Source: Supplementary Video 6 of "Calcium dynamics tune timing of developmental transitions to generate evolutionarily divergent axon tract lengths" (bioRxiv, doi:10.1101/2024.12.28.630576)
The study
The authors grow human and mouse brain organoid slices in micropatterned PDMS devices, where axons leave the slice and bundle into tracts along a channel. They compare axon tract growth and calcium activity between the species, and use drugs to test the role of calcium channels.

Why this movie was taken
It belongs to a drug-treatment set (DMSO control, L-type voltage-gated calcium channel antagonist, agonist). It shows part of a living axon tract from a human organoid slice (day 69), treated with nimodipine, the antagonist; the dose for this movie is not stated (1 or 10 µM was used in the study). Cells were given an AAV carrying the calcium sensor GCaMP7f (brighter when calcium rises), shown here in false colour, apparently dark blue/purple for low and orange/yellow for high signal. Single panel, single plane, spinning disk confocal with 60x water lens, 37 °C, one frame per second, 0 to 300 s (printed clock). Scale bar 10 µm.

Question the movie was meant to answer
What calcium activity, if any, is seen in human axons during treatment with an L-type calcium channel antagonist?

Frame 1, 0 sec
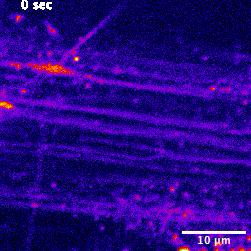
Human cortical-type neurons in the organoid slice have sent their axons out along the channel, where they run side by side as a loose bundle. A few thin processes cross it or leave at an angle, perhaps branches or axons that have not joined the bundle. The cell bodies are not evident here, so any calcium rise must come from spikes travelling down the axons, local channel opening, or release from internal stores. In growing neurons generally, depolarisation opens voltage-gated channels, and pumps, exchangers and buffers then clear the calcium within seconds; these transients can influence growth cone advance and branching. Nimodipine blocks the L-type (CaV1) channels but largely spares N- and P/Q-type channels, so the recording asks what activity persists without the L-type share.

At this instant most axon shafts give a low, even GCaMP7f signal, consistent with resting calcium. One axon has a bright swelling about 7 µm long, and another is bright where it enters the field. These could hold raised calcium, or simply more cytoplasm and sensor, since GCaMP7f brightness also follows expression and thickness. The small bright puncta may be varicosities, cross-cut processes or sensor-filled fragments. Only changes over time can separate calcium activity from these static differences.

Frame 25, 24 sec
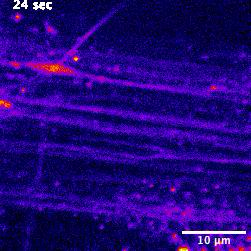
The axons stay close to calcium rest over these 24 s. The one candidate for activity is faint: at 14 s a mid-bundle axon brightens slightly along roughly 12 µm of shaft and is back at baseline a second later. That shape and speed would suit a small spike-driven calcium rise, but it lies near the noise, so I hold it loosely. No stronger rise spreads along any shaft. The swelling keeps nearly the same GCaMP7f signal throughout, which argues against a brief rise there and favours locally more cytoplasm and sensor, though sustained high calcium is still possible. Quiet axons fit L-type block, but they may simply be firing little.

The axons are still moving material. Just beyond the swelling, a small bright varicosity creeps along its axon, away from the swelling, covering about 2 µm (roughly 0.1 µm/s). It keeps its compact form, so it is probably a travelling bulge of sensor-filled cytoplasm, perhaps around cargo carried along microtubules, rather than a calcium wave. In other neurons, fast transport usually runs near 1 µm/s, so this cargo would be slow or often pausing.

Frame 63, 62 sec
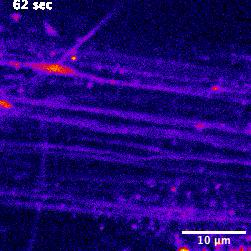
The axons remain largely at calcium rest through the first minute: no rise spreads along a shaft, and the steady swelling further supports extra cytoplasm and sensor over a transient. A spot about 1.5 µm long lights a mid-bundle axon at 62 s while the rest of its shaft stays dim. A local calcium rise would begin and end on the axon. Instead, a fainter blob sits just outside this axon at 59 s and overlaps its margin at 60 s, before the spot is bright on the shaft. The sequence suggests loose sensor-filled material drifting onto the axon, like the fragments that cross the space outside the bundle from about 37 s. A local rise is still possible.

The small varicosity beyond the swelling keeps its pace of about 0.1 µm/s until roughly 47 s. A matching bulge then sits nearly still, about 2 µm beyond its 24 s position, so the cargo has probably stalled.

The thin crossing process slides gradually along the bundle, by about 0.3 µm at its near end and 0.7 µm toward its far end. Because the parallel axons hold position, this is probably tension or shifting adhesion, as in axon zippering elsewhere.

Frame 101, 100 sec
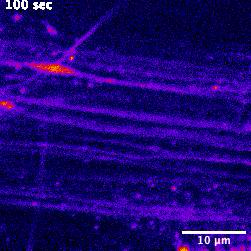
The axons stay near calcium rest to 100 s, with no clear rise spreading along a shaft. A faint streak about 5 µm long, aligned with the bundle, shows for one second at 68 s but is too weak to assign to an axon. The mid-bundle spot seen at 62 s peaks at about 63 s and is gone by 65 to 66 s, without spreading along its axon. Its arrival from beside the axon still makes drifting material the likelier reading, so it is not firm evidence of activity under nimodipine.

The varicosity beyond the swelling stays stalled, within about 0.5 µm of its 62 s position. Slow axonal cargo often alternates runs with pauses as motors detach or meet local obstacles. Farther along the same axon, a bright varicosity holds its place, and at 78 s a second one appears about 3.4 µm before it. It stays distinct until about 96 s. It could be fast cargo that has just stopped there, a local calcium rise lasting some 18 s, or material entering focus.

A thin process now shows on the opposite side of the swelling, in line with the oblique one. The oblique process may therefore be a separate neurite crossing this axon rather than a branch from it.

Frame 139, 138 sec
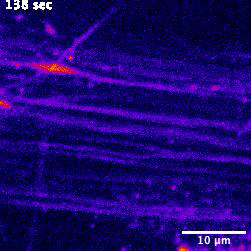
The axons stay at calcium rest from 100 to 138 s: shaft GCaMP7f remains low, and the large swelling keeps its size and signal. A plateau lasting over two minutes is best explained by a local store of cytoplasm and sensor. This fits L-type block, but the quiet cannot be credited to nimodipine without knowing whether these axons would otherwise fire.

Small-scale remodelling continues. The varicosity just beyond the swelling flattens into its shaft, probably as its contents spread out or leave the focal plane. Farther along that axon, the bright varicosity holds position, while the one 3.4 µm before it, which appeared at 78 s, is mostly weak and brightens again briefly, as at 138 s. Its return to one site suits a pool of cytoplasm at the edge of focus better than passing cargo, though repeated small calcium rises are possible.

The oblique process bends slightly, as a neurite under low or changing tension might. The thin crossing process has stopped sliding along the bundle, so its adhesions or tension have probably reached balance.

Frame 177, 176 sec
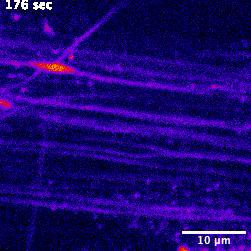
The axons remain at calcium rest from 138 to 176 s. Shaft GCaMP7f stays low and the large swelling is unchanged, so nearly three minutes under nimodipine have shown no clear rise spreading along a shaft. The bright axon where it enters the field dims slightly, which could mean a slow fall in calcium, bleaching, sensor-filled cytoplasm shifting, or a small change of focus.

On the axon with the swelling, the varicosity that was clear at 138 s is faint by 144 s, distinct again at 149 s and still detectable at 176 s. Flickering at one site without moving suggests a pool of cytoplasm near the edge of focus more than a single brief calcium rise. Its neighbour 3.4 µm farther on persists and stretches along the shaft, probably a stable pool of cytoplasm, perhaps around stalled cargo.

The oblique process straightens, as a neurite regaining tension might. Its partner beyond the swelling is clearer and roughly in line, strengthening the case for one neurite crossing this axon. The thin crossing process begins to creep back, by about 0.2 µm, so the tension or adhesion holding it is shifting again.

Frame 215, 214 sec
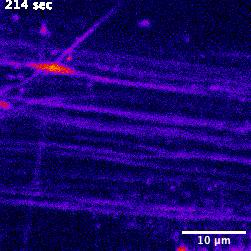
The axons stay near calcium rest from 176 to 214 s: no clear GCaMP7f rise spreads along a shaft, and the large swelling holds its signal. Signs of activity under nimodipine remain limited to small, ambiguous spots.

The far varicosity on the swelling's axon keeps its site and its signal across the interval; its moment-to-moment changes are no larger than the noise. After minutes at one place, a stable pool of cytoplasm, perhaps around stalled cargo, remains its best explanation.

The thin crossing process moves most here, sliding back along the bundle by roughly 0.5 µm over much of its length while the parallel axons shift far less. A neurite released from one set of contacts and pulled by its own tension could move this way, though nothing here reports force or adhesion.

Outside the bundle, fragments about 2 µm long drift past between 210 and 214 s. They change place within a second or two and lie on no axon, so they are probably loose sensor-filled debris rather than calcium rises.

The bright axon where it enters the field looks dimmer and smaller, but slight field drift also moves it out of view, so this is poor evidence of falling calcium.

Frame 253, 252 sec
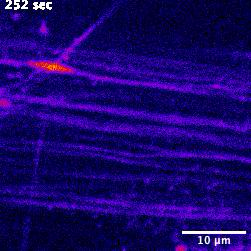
One axon now shows a clear calcium transient. At 222 s an axon on the far side of the bundle from the swelling brightens along about 17 µm of shaft, its displayed signal rising by roughly half. The whole length lights within one frame, about a third of the rise remains a second later, and the axon is back at baseline by about 225 s. The neighbouring axons stay dim, so this is activity in one axon rather than a bundle-wide burst. A rise that fills so much shaft within a second, on an axon that does not move, fits calcium entering behind one or a few action potentials, although the frame rate is too slow to show direction.

Nimodipine has therefore not silenced this axon completely. Entry could come through N- or P/Q-type channels, incompletely blocked L-type channels, or internal stores. In mouse peripheral axons, an N-type blocker cut spike-evoked shaft transients by about 40% and an L-type blocker by only about 15% (PMC4889576), so shaft calcium need not depend mainly on L-type channels.

Elsewhere the shafts stay near rest. The large swelling and the far varicosity on its axon hold their signal and sites, as stable pools of cytoplasm should.

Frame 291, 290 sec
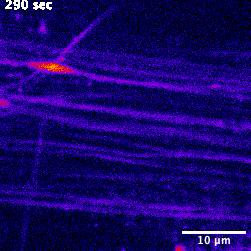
The axons are back near calcium rest from 252 to 290 s: GCaMP7f stays low along the shafts, no second rise like that at 222 s appears, and the large swelling keeps its size and signal. One clear transient in nearly five minutes points to sparse activity in this field. That could reflect L-type block, but axons that rarely fire would look the same, so the drug's effect can only be judged against other recordings and a baseline.

The fainter process across the swelling is distinct again by 277 s, supporting a focus shift rather than retraction. By 290 s it appears kinked, turning toward the neighbouring axon. It may be slackening or attaching there, as neurites do when tension and adhesion change, but a second process entering focus could give the same shape.

The far varicosity is still at its site on the swelling's axon, which favours a stable cytoplasmic pool, perhaps around stalled cargo. The thin crossing process also holds its place.

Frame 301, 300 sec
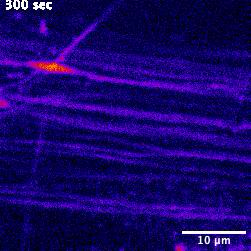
The axons finish the recording near calcium rest, with one faint exception. At 291 to 292 s the axon that gave the 222 s transient brightens again along much of the same path, by only about a tenth of its resting signal, and falls back within seconds. The repeat along the same path favours a second, smaller calcium rise in that axon, but it lies close to the noise. Elsewhere shaft GCaMP7f stays low and the large swelling holds its signal. The five minutes therefore show sparse activity under nimodipine, not complete silence. This is compatible with L-type block, which would not by itself stop sodium spikes or entry through N- and P/Q-type channels, and equally with axons that seldom fire.

The far varicosity looks weaker at 300 s than at 298 s but keeps its site. It has varied this way before without moving, so focus or noise is likelier than a calcium change. The kinked process across the swelling is still visible at 294 s but hard to trace by 300 s, so the suggestion that it was slackening or attaching to its neighbour remains poorly supported.

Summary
Human neurons in the organoid slice send axons into the channel, where they form a loose parallel bundle. Depolarisation can admit calcium through voltage-gated channels; nimodipine blocks mainly the L-type share, and clearance returns calcium to rest within seconds. Most shafts kept a low GCaMP7f signal from 0 to 300 s, but one axon was active. At 222 s, an axon on the far side of the bundle from the swelling brightened by roughly half along about 17 µm of shaft, then returned to baseline by about 225 s. A much weaker rise along the same axon at 291 to 292 s, and a faint one-second rise on a mid-bundle axon at 14 s, are possible further events. The large swelling stayed bright, most likely because it holds more cytoplasm and sensor.

The axons still moved material and shifted slightly. A small varicosity crept about 4 µm along the swelling's axon in 47 s, stalled, then flattened by 138 s. Farther on, one varicosity kept its site throughout and another appeared at 78 s. The thin crossing process slid along the bundle by 62 s, then back by about 1 µm at its far end by 252 s, more than the slight field drift.

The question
Calcium activity persisted during nimodipine, but it was sparse: one clear single-axon transient in five minutes, plus faint candidates. The spot at 62 s is weak evidence, because a blob lay beside that axon three seconds earlier and loose material also drifts outside the bundle. In the DMSO recording, axons brighten along much of the visible shaft, for example at 126 s and strongly near 180 to 240 s. In the agonist recording, such rises recur many times. The order fits an L-type contribution. However, each is one field with different axons and sensor brightness, so this is not a rate comparison. The transient shows that nimodipine did not abolish axonal calcium rises here; it does not show which channels carried it. N-type channels are a reasonable guess, since in mouse peripheral axons an N-type blocker cut shaft transients more than an L-type blocker did (PMC4889576). Recording the same axons before, during and after the drug, with evoked spikes, would settle this. At one frame per second, direction and speed cannot be read.

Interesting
1. The 222 s transient stayed in one axon while its neighbours remained dim. It may be one or a few spikes that still admit calcium under nimodipine. I am confident of the rise, but not of its cause. Faster imaging with tetrodotoxin, then N- and P/Q-type blockers, would test this.

2. The isolated punctum beside the oblique process loses about half its signal while the swelling's peak barely changes. Bright round bodies in the DMSO and agonist recordings fade too, so bleaching is likely. The swelling may be refilled with fresh sensor from the rest of its axon, whereas sealed fragments cannot be. My confidence in that explanation is moderate. Photobleaching the swelling and watching recovery would test it.

3. The thin crossing process slides one way, then back, while the parallel axons shift less. Changing tension or adhesion could move it, as in axon zippering. I am confident of the motion, but not of the mechanism. Three-dimensional tracking with actomyosin inhibition or adhesion blockade, with and without nimodipine, would test it.

